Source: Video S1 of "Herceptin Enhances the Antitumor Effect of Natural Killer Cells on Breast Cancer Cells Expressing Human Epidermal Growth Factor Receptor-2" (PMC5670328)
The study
The authors expand NK cells from the blood of breast cancer patients for 15 days with IL-2 and IL-15, in flasks coated with Herceptin (an anti-HER2 antibody), coated with control IgG1, or uncoated (blank), and compare the NK cells obtained.

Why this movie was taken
It is the Herceptin-treated condition of a live-imaging co-culture test; other movies show blank NK cells, IgG1-treated NK cells, and Herceptin-treated NK cells alone. Human NK cells (the smaller, unlabelled cells) are mixed 40:1 with SK-BR-3 breast cancer cells (HER2-positive; larger, green from a carboxyfluorescein dye) in a glass-bottom dish without IL-2, left to settle for 2 min and imaged at 37°C with a 40× objective. Single panel, green fluorescence with transmitted light. The methods give one image every 30 s for up to 2 h; the file has 120 frames with no printed clock, so its exact interval and span are unsure. No scale bar. The condition is taken from the caption and file order; no label in the frames confirms it.

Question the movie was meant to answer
How do Herceptin-treated NK cells behave over time in the presence of SK-BR-3 cells, in shape, movement and contact with the target cells?

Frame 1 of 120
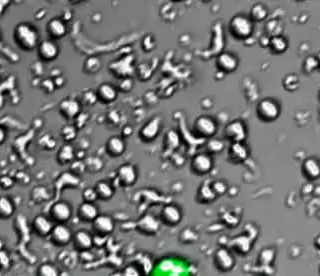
This dish holds expanded human NK cells mixed with HER2-positive SK-BR-3 breast cancer cells. In general, NK cells crawl by remodelling actin and probe surfaces they meet. When activating signals outweigh inhibitory ones, they form an immune synapse and release perforin and granzymes into the target. Herceptin's Fc end can engage CD16 on NK cells, so the antibody coating may have stimulated them during expansion; whether any antibody was carried over to bridge them to HER2 is unknown. The experiment asks how cells with this history change shape, move and contact tumour cells without IL-2.

The NK population is already mixed at the start. Many cells are round and smooth, as expected of resting or newly settled lymphocytes, while others are stretched, forked or trailing long thin processes, which suggests active cytoskeletons and adhesion to the glass. These shapes occur far from any visible target, so contact with a tumour cell in view is not needed for them. The many small bodies are probably fragments or dying cells carried over from culture.

Only one SK-BR-3 cell is visible, cut off by the field edge. Its strong carboxyfluorescein signal suggests its membrane still holds dye. Irregular NK cells lie close beside it, but one frame cannot show whether they have formed synapses.

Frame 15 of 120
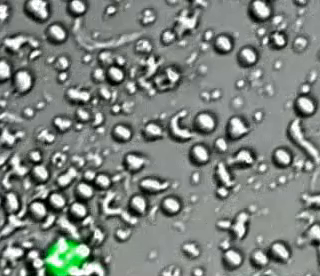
The motile NK cells keep crawling and have gathered around an SK-BR-3 cell, which itself is moving. The labelled cell slips out of view within one frame interval, returns a few frames later, probably as the same cell, and travels about five NK-cell diameters along the edge before entering the field. The curved strand and several round cells elsewhere stay put apart from small jitter, so the stage is not drifting that way. If frames are 30 s apart, this is roughly 0.7 NK-cell diameters per minute, probably 6-7 µm/min. That is too fast for a carcinoma cell to crawl, and at least as fast as the 2.5-3 µm/min measured for NK cells in directed migration elsewhere [PMC4170134]. The NK cells pressed against and over it are therefore probably towing or pushing a weakly anchored target, as NK cells have occasionally been seen to do [PMC4170134], though fluid flow could contribute.

Irregular NK cells reshape from frame to frame, turning forked, crescent or spindle-shaped, as expected of rapid actin turnover. Most round cells stay round, and those near the target shift as a loose cluster, perhaps jostled by motile neighbours. The target still holds its carboxyfluorescein, so contact has not yet led to obvious membrane rupture.

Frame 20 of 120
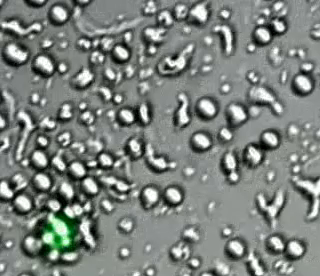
The NK cells now surround the SK-BR-3 cell more completely and keep reshaping against it. Irregular cells spread along its flank and rounded bodies sit on or over it, which fits sustained adhesion and probing, though transmitted light cannot show synapses or granule release. The target's travel has slowed: unlike before, the strand and stationary round cells also shift, by about half a cell, so only part of its apparent advance is its own.

The target's carboxyfluorescein falls by about two-fifths over these few frames, and the parts left uncovered dim too. NK-cell cover alone therefore explains it poorly, and bleaching should not set in so abruptly. Round neighbours stay equally sharp, so a change of focus would have to involve the target alone. Early membrane leakage is possible, but tilting or lifting of the target could look similar, so killing is not established.

Away from the target, one NK cell goes from crescent to round to spindle beside a neighbour that stays round. A round outline can therefore be a passing phase of crawling rather than rest. A forked cell advances more than one cell diameter across open glass, again showing motility without visible target contact.

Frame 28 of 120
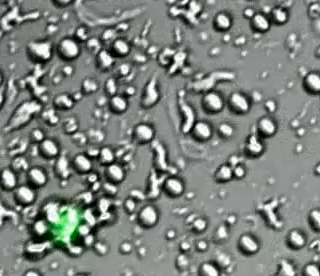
The NK cells stay clustered around the SK-BR-3 cell, and its motion now looks like a tug-of-war. The target jumps away from the cluster by about one NK-cell diameter, wavers, then leaps back by about one and a half within a single frame interval, ending close to where it began, while round neighbours barely move. Such reversals argue against steady flow and fit contractile NK cells pulling or pushing a loosely attached tumour cell. Over the same period, elongated and curved NK cells reorganise along its flank, so by now a collar of irregular cells and small rounded bodies surrounds it. Some of those bodies could be target blebs, but without an NK label this is uncertain.

The target's carboxyfluorescein becomes fuller and smoother midway, dims again, and ends at about two-thirds of the level seen when the target first came fully into view. The part that returned was probably hidden by cover or by the target's position; the part that did not could be dye lost through a partly damaged membrane. Enough remains that complete lysis is not evident.

On open glass, the forked cell crawls out of view; another NK cell climbs between round neighbours and takes up a similar branched shape, so this form recurs during migration.

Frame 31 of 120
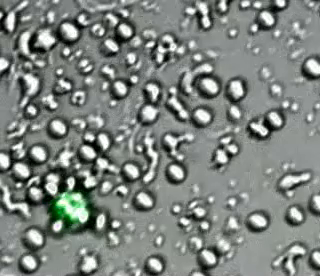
The NK cells keep exchanging places around the SK-BR-3 cell, but the tug-of-war has paused. The whole field shifts by most of a cell diameter and the target shifts with it, so it barely moves relative to round neighbours. Its collar turns over: a long NK cell briefly lies against one flank, that side thins to a few small bodies, and cells gather on the opposite shoulder. A flattened cell at the target's edge seems to round up and part from it, which suggests that some contacts are brief.

The target becomes more compact and stays strongly carboxyfluorescein-positive. Rounding could follow released tension or early injury; membrane rupture is not evident.

Elsewhere, a spindle-shaped NK cell bends into a crescent around a round neighbour, so wrapping is not specific to tumour cells. One previously smooth round cell acquires a pointed outline and a thin tail, perhaps a uropod or membrane tether, which suggests that round cells can polarise. A forked cell crawls more than one diameter while straightening.

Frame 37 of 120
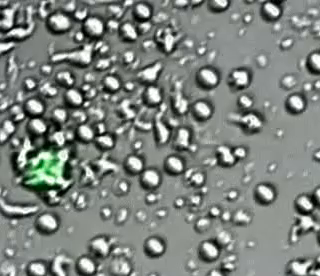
The SK-BR-3 cell now looks mechanically loaded by its NK-cell collar. It loses its compact shape, narrows, then broadens into an angular body with irregular NK cells at its margins. It also moves back into the round-cell cluster by nearly two NK-cell diameters, well beyond the field shift. Nearby round cells move with it, so the tug-of-war has resumed, probably through uncoordinated pulling and pushing by attached NK cells. The target's own cortical contraction could add to the deformation.

A long NK cell curves along the target's lower flank; a similar cell then lies separated from it, consistent with transient contact. Carboxyfluorescein becomes streakier but remains strong, so stretching or overlying cells explain this better than gross membrane rupture; sublethal injury remains possible.

Away from the target, the crescent NK cell leaves its round neighbour, which is outwardly unchanged. Another rounds, elongates and rounds again with a thin trailing process, while the earlier pointed cell becomes smooth. Polarisation is thus reversible.

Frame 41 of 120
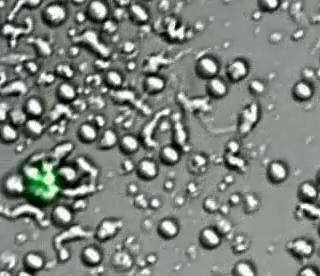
The SK-BR-3 cell is pulled out of the round-cell cluster again, reversing its last move, and this time most round neighbours stay behind. After allowing for the field shift, it travels a little over one NK-cell diameter, opening bare glass above it. NK cells first form a flattened collar, then become elongated bodies projecting from its flank, and finally loop around a rounded cell beside it. That radial arrangement fits cells holding the target at one end while crawling outward, probably with actomyosin tension. The long cell below folds up, re-extends and lies close to the target again, so repeated contact is possible.

The target's visible dyed area shrinks by about a sixth midway into a compact body, then regains nearly its former size as a patchier one. Such quick reversal fits brief contraction or coverage by NK cells better than loss of cell contents. Carboxyfluorescein remains, so lysis is still not shown.

Away from the target, the tailed NK cell rounds up, then becomes a spindle. A round cell shifts against two others after an elongated NK cell contacts it, perhaps pushed passively.

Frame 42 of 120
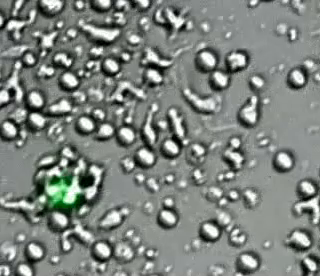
The NK cells gather from a loose radial arrangement into a tight collar around the SK-BR-3 cell. Within one frame interval, the dyed body shifts slightly more than one NK-cell diameter toward the looped NK cell, while most round neighbours only follow the small field shift. The open loop closes against the target and projecting bodies shorten into the cluster. This fits attached NK cells contracting after extension and hauling the target along, though pushing from its other side is possible.

The target's carboxyfluorescein is broken by dark gaps and its outline is slightly smaller, but its total signal hardly changes. Overlying NK cells explain that better than fresh leakage. Crowded small bodies line one shoulder; target blebbing or early injury remains possible, since membranes cannot be assigned there. The remaining dye argues against complete lysis.

On open glass, one branched NK cell becomes a smooth curved spindle, while another elongated cell becomes an arched fork. Protrusions thus form and retract within one interval, without a visible tumour contact.

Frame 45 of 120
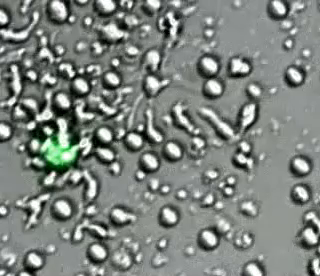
The NK-cell collar and the SK-BR-3 cell now travel back to the round-cell cluster, reversing the previous haul. The target covers about two NK-cell diameters, sideways and then inward, before swinging toward the cluster's far side in the last step. Distant round cells barely move, but those just ahead are displaced, probably pushed. The round NK cell that had touched the target is left behind across bare glass, so touching it need not mean firm adhesion. The forked cell on the other flank also separates. By contrast, irregular NK cells trail as a stretched chain, consistent with adhesion under load.

An elongated NK cell ends up radially across the target, whose dyed edge points toward a small cell bridging to round neighbours, suggesting local traction. Carboxyfluorescein fills in again and the dark gaps close, favouring NK-cell cover or focus over leakage; killing is still not evident.

On open glass, the curved spindle-shaped NK cell straightens and crawls until its tip reaches a pear-shaped neighbour. A thin strand beside it, separate from the early landmark strand, changes its curve as the cell passes, so it is probably a flexible tether or fibre.

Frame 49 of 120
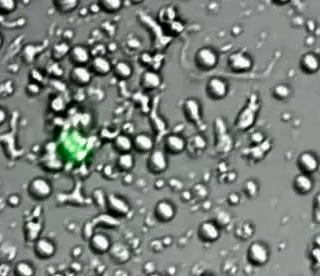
The NK cells keep the SK-BR-3 cell in a changing collar that now seems to push as well as pull. After a near pause, the target moves about half an NK-cell diameter in the last step. The round cells ahead of it shift in graded fashion, the nearest most and distant ones hardly at all, as if a crowded row were being compressed. A looped NK cell lies at that interface. On another flank, round cells move away by about one diameter, opening bare glass. Crawling NK cells wedged between them could drive both movements.

Below the target, an irregular NK cell touches a round neighbour, which jumps more than one diameter; the two are then apart, fitting a brief push. The target is narrower but retains patchy carboxyfluorescein, so lysis remains unsupported.

Another NK cell passes through crescent and forked shapes as it moves away from the target. On open glass, the spindle and pear-shaped cells separate and keep reshaping, so their contact was brief.

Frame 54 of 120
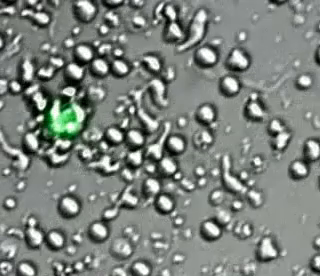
The collar NK cells keep hold of the SK-BR-3 cell as it is drawn back toward the upper row of round cells. It advances a little over one NK-cell diameter, at a fairly even pace, while that row barely moves. The NK cell at the previous push interface briefly becomes a thin projection, with the target's dyed edge pointed toward it. That point soon disappears and glass opens on this side, so a tether probably let go, leaving traction from the remaining collar to dominate. An NK cell lying over the dye could mimic the point.

The target rounds up and its carboxyfluorescein stays strong around small overlying bodies, so lysis is still not evident.

Contacts keep turning over. The forked NK cell below the target crawls more than one diameter to nearby round cells, and the arched one leaves its round neighbour. Another round cell slides more than a diameter away from the target without visibly polarising, perhaps because it is weakly attached. On open glass, the spindle-shaped NK cell and the pear-shaped one become compact.

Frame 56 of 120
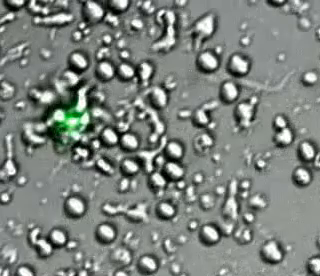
The NK-cell collar jerks the SK-BR-3 cell away from the round-cell row by about one NK-cell diameter, and most of that displacement is undone by the next frame, while the field shifts only slightly. Such a quick recoil fits attached cells under opposing tension, though a direct shove is possible. An elongated NK cell lies radially at the target's row-facing edge through both steps, so it could be helping to pull the target back. Two round cells beside the target shift about half a diameter toward it, probably dragged.

Carboxyfluorescein becomes patchier, and the side facing open glass first shows a pale bulge and then a faint, granular margin. Blebbing or early injury is possible, but overlying NK cells or focus could produce this too; bright dye remains, so lysis is not shown.

Away from the target, an NK cell that was round now has projecting processes, and the spindle becomes a broad body with a tail, so polarisation continues without visible tumour contact.

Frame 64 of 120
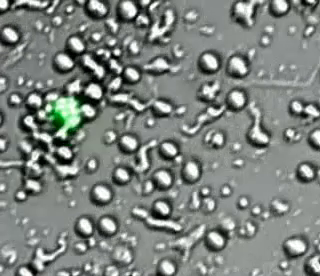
The NK cells rebuild the collar while the SK-BR-3 cell rocks back and forth, so the opposing-tension picture still holds. The target first swings away from the round cells at its side, comes back against them by about one NK-cell diameter, lingers, then retreats by a similar distance with little field shift, leaving bare glass. During the pause an NK cell arches over its upper side, and a very long one stretches from beyond the field edge to its lower flank, a likely towline. The arch then gives way to short bodies, and irregular NK cells gather below the target. After these swings it ends only about half a diameter from its start, having stepped toward the upper round cells.

Late on, a chain of irregular NK cells links the target to the upper round cells and enters their group. Two round cells shift outward and one appears beside the target, probably shoved aside.

Carboxyfluorescein goes from patchy to a strong crescent, then a compact body with a point toward the lower NK cells. NK-cell cover still explains the gaps better than leakage, although sublethal injury cannot be excluded.

On open glass, an arched NK cell extends and crawls toward a round neighbour, so motility persists without visible target contact.

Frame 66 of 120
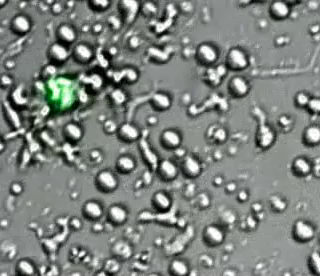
The collar NK cells haul the SK-BR-3 cell toward the upper round cells, then it partly slips back. After allowing for the field shift, the target jumps about one NK-cell diameter in the first step and recoils by roughly a third of that in the second, again consistent with opposing elastic tension. Glass opens between it and the round cell below, which does not follow, so that cell was probably not firmly attached.

The lower collar loosens: the crowded NK cells spread into separate spindles, a crescent and branched forms, some lying radially as if crawling outward. Above, a smooth round cell appears where an irregular one lay, so rounding or exchange is likely. The long NK cell extending away from the target shortens and rounds, suggesting protrusion retraction.

Carboxyfluorescein remains strong but broken into streaks beneath small bodies. Coverage or membrane folding could explain this; lysis is not evident.

On open glass, an elongated NK cell shortens and pulls away from its round neighbour, while another branches beneath a different one.

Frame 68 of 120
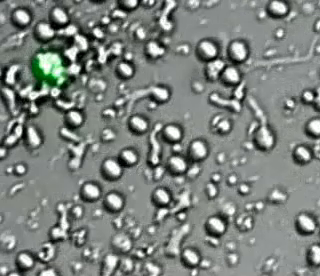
The collar NK cells haul the SK-BR-3 cell further into the upper round cells, and this time it does not slip back. It moves about one NK-cell diameter in the first step, then only follows the field shift, as if opposing tensions have balanced. The nearest upper round cells are displaced most, distant ones hardly at all, consistent with pushing. A third round cell is lost from that group where an angular NK cell appears, so polarisation or exchange is possible.

A knobbed NK cell projects from the target's flank, then lies compactly against it, while irregular cells gather into an arch below, perhaps restoring the lower contacts. The target goes from narrow to round, with a smooth dyed margin on its less crowded side. Strong carboxyfluorescein there argues against gross rupture; the bright lumps could be overlying NK cells or blebs.

On open glass, a forked NK cell extends an arm to a round neighbour, which shifts about a third of a diameter, probably nudged. Another retracts its long arm while moving around a round cell.

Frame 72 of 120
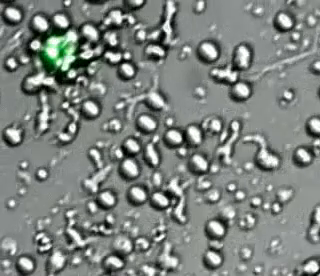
The collar NK cells drive the SK-BR-3 cell further against the upper round cells, so the apparent balance of tension was brief. The target moves nearly one NK-cell diameter in the first step, pauses, dips slightly, then shifts sideways along that row, while distant cells hardly move. As it leaves, the arch of NK cells below opens into long, branched bodies. These become two parallel legs, converge, then separate, one ending beneath a broad NK cell spread at the target's lower edge. Active crawling combined with stretching by the departing target could explain them, though attachment is not resolved.

Carboxyfluorescein remains strong but ends up more broken by bright bodies. NK-cell cover or blebbing could do this; lysis is not shown.

On open glass, a forked NK cell reaches the long process of a pear-shaped one, lies alongside it, then parts as a spindle, another brief NK–NK contact. In the four-cell group, an irregular NK cell broadens as its round neighbour moves gradually by almost one diameter, probably pushed aside.

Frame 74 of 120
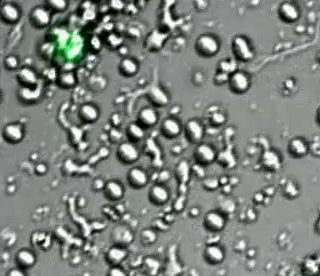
The collar NK cells press the SK-BR-3 cell harder against the upper round cells, then lose that ground. It first moves inward by about half an NK-cell diameter, and the nearest round cell moves with it while distant cells hold still. It then slips sideways and back by about as much once the field shift is subtracted, leaving a gap to that round cell, which does not follow. This fits compression without firm adhesion, followed by opposing traction.

At the lower edge, the broad NK cell I described resolves into a round cell beside an irregular one, so it was probably overlapping cells. A long branched NK cell below then lies clear of the collar, curved around a round neighbour, so its link to the target was brief or absent.

Carboxyfluorescein stays strong among bright lumps, again without evidence of lysis. A pale body on one flank could be a bleb or an NK cell.

On open glass, a spindle-shaped NK cell branches, then shortens into a pear shape beside a round cell, so polarity keeps cycling without visible target contact.

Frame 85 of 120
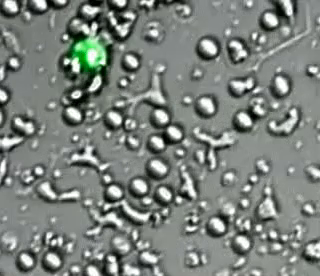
The collar NK cells shift from surrounding the SK-BR-3 cell to mainly two opposing groups. The target rocks, then over the last three frames moves sideways and down by slightly more than one NK-cell diameter, opening bare glass behind it. On its lower side, irregular NK cells enter the gap beside a round cell that moves away around the same time. They end as a chain between the two, consistent with wedging and perhaps later tethering.

Pale bodies rim the target midway and dark gaps appear in its dye, but carboxyfluorescein finishes strong and more continuous. Blebbing cannot be excluded, though shifting NK-cell cover fits the reversal; lysis is not evident.

Below, a branched NK cell curls into a knobbed ring, then opens into a fork and finally a flat arch, showing rapid cytoskeletal remodelling. By contrast, a cell with long fixed processes gradually flattens its domed body into a triangle, suggesting anchored spreading rather than crawling. The central round-cell group loosens as branched NK cells move among them; one round cell travels over two diameters, probably pushed, though its own motility is possible.

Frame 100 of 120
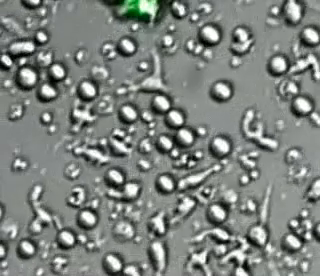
The NK cells' tug-of-war gives way to sustained one-way haulage. The SK-BR-3 cell travels about three NK-cell diameters beyond the small field shift, upward and sideways, until it is partly outside the field, while the anchored three-armed cell holds its place. The lower NK chain breaks from its round neighbour early, and that neighbour stays behind, weakening my tether suggestion. Irregular NK cells remain crowded at the leading side, probably pulling, until they leave view. Loss of opposing traction could explain the persistent direction.

Carboxyfluorescein breaks into streaks, then reappears in broader bright patches in the part still visible. A pale body beside the target midway could be a bleb or an NK cell, so lysis remains unproven.

Away from the target, the three-armed cell keeps its flat, triangular body. A second, separate triangular cell in the lower field rounds up and shifts about one diameter while its thin process stays fixed at the far tip, fitting an adherent tail. Several branched NK cells gather in the lower field, without a visible tumour cell to attract them.

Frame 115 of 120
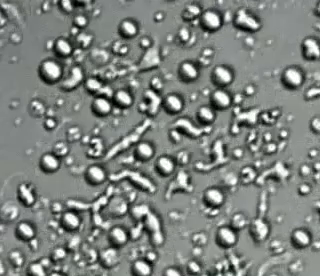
The NK cells' haulage of the SK-BR-3 cell has stopped as it leaves the field. The whole field slides the same way, and once that is allowed for the target hardly moves while still visible, so the slide rather than traction carries it out of view. Irregular bodies also fringe its trailing margin, so attached NK cells were not confined to the leading side. Its carboxyfluorescein disappears because the cell has left view, with visible dye retained until then. Its fate is therefore unresolved, and this movie has not shown lysis.

Without a visible target, NK cells below stay highly active. Forked and hooked cells flatten and stretch into spindles over two round-cell diameters long. Several briefly line up end to end between round cells, then part, so these NK–NK contacts are transient. The central round-cell row loosens, probably wedged apart by crawling neighbours. Meanwhile the three-armed cell flattens into a broader triangle as its upper arm merges into the body, consistent with further spreading on the glass, while the second tailed cell keeps its long process.

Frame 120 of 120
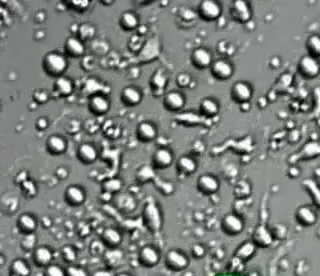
The NK cells keep cycling between shapes to the end, and this interval shows an irregular one rounding up: a tripod-like cell becomes a spindle, then a pear, and ends as a smooth round body beside other round cells. At least some round cells are therefore recently motile, with protrusions probably retracted by cortical contraction. The long spindle does not glide straight on; it bends at sharp angles, shortens abruptly and re-forms as a hook. Another NK cell wraps under a round neighbour, then straightens, leaving it outwardly unchanged.

Carboxyfluorescein reappears at the lower edge, nearly vanishes, then returns. Because the first SK-BR-3 cell left on the upper side, this is probably a second target, partly brought in by the field's upward shift. An elongated NK cell lies close by, so some of the earlier motility below may have involved an unseen tumour cell. The movie thus supports vigorous crawling, remodelling and repeated target contact, but does not demonstrate killing or a Herceptin effect without the control movies.

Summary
NK cells crawl by remodelling actin, probe what they touch and, if activating signals dominate, form synapses and release lytic granules. Here a motile subset did the crawling and probing, while many neighbours stayed round. If frames are 30 s apart, the file spans about 1 h.

By frame 15 (about 7 min), irregular NK cells had gathered on an SK-BR-3 cell, and by frame 20 they formed a collar. Its carboxyfluorescein then fell by about half in three minutes (frames 15–21), recovered only partly, and stayed near 60% of the early level, with further reversible patchiness that fits NK-cell cover. From frames 22 to 85 (about 11–42 min) the target was repeatedly displaced and recoiled, deforming at frame 37 and pressing into round cells near frame 72. Opposing traction by attached NK cells probably explains this. One-way haulage of about three NK-cell diameters followed (frames 85–100); a slide of the whole field then took it out of view. NK cells elsewhere kept switching between forks, spindles, crescents and round forms. A probable second target appeared at the edge by frame 120.

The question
The movie answers the question partly. Many NK cells in this condition change shape rapidly and reversibly (frames 1, 54, 72, 120), crawl with or without a visible target, and crowd around one SK-BR-3 cell in a collar that exchanges members (frames 15–100). Synapses and granule release are not visible. The lasting dye loss permits partial membrane injury but does not prove it, and retained dye does not prove viability; CFSE killing assays add a separate death dye [PMC8624610].

In the blank and IgG1 movies, the main target kept a smooth outline, lost only about a fifth of its dye gradually, had few NK cells on it and moved about a quarter as far per frame. Yet blank NK cells were nearly as often irregular (34% against 38% of cells), and a second blank target at the field edge was dim, ragged and crowded. Shape cycling therefore does not require Herceptin. The Herceptin-treated NK cells filmed alone were nearly all round (about 5% irregular), which suggests that co-culture promotes motility, although a trace of labelled signal crosses that field's edge. With one movie per condition and essentially one target followed in each, a Herceptin effect is suggested, not shown.

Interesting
First, NK cells appear to tow a whole tumour cell, as occasionally reported for activated NK cells [PMC4170134]. This could strain synapses or expose new target surface. I am confident that the target moves independently of the field, and moderately confident that NK traction drives it. Labelled NK cells, traction-force imaging and myosin inhibition would test this, with targets alone as a flow control.

Second, the target's early dye loss could be sublethal injury. In cytotoxic T cells, several reversible perforin hits add up to kill solid-tumour cells [PMC8410835], and a crowded collar could deliver them. I am confident of the loss and unsure of its cause, since cover or a change in the target's height could contribute. Propidium iodide or a calcium reporter in the target would separate these.

Third, two cells look anchored by long processes. The three-armed one flattens steadily from a dome to a broad triangle (frames 74–120), while another rounds up on its tail (frames 86–100). They could be strongly adherent NK cells or contaminating monocyte-derived cells; I am sure of the behaviour, not the identity. Staining for CD56, CD3 and CD14 would identify them, and integrin blockade would test their anchorage.

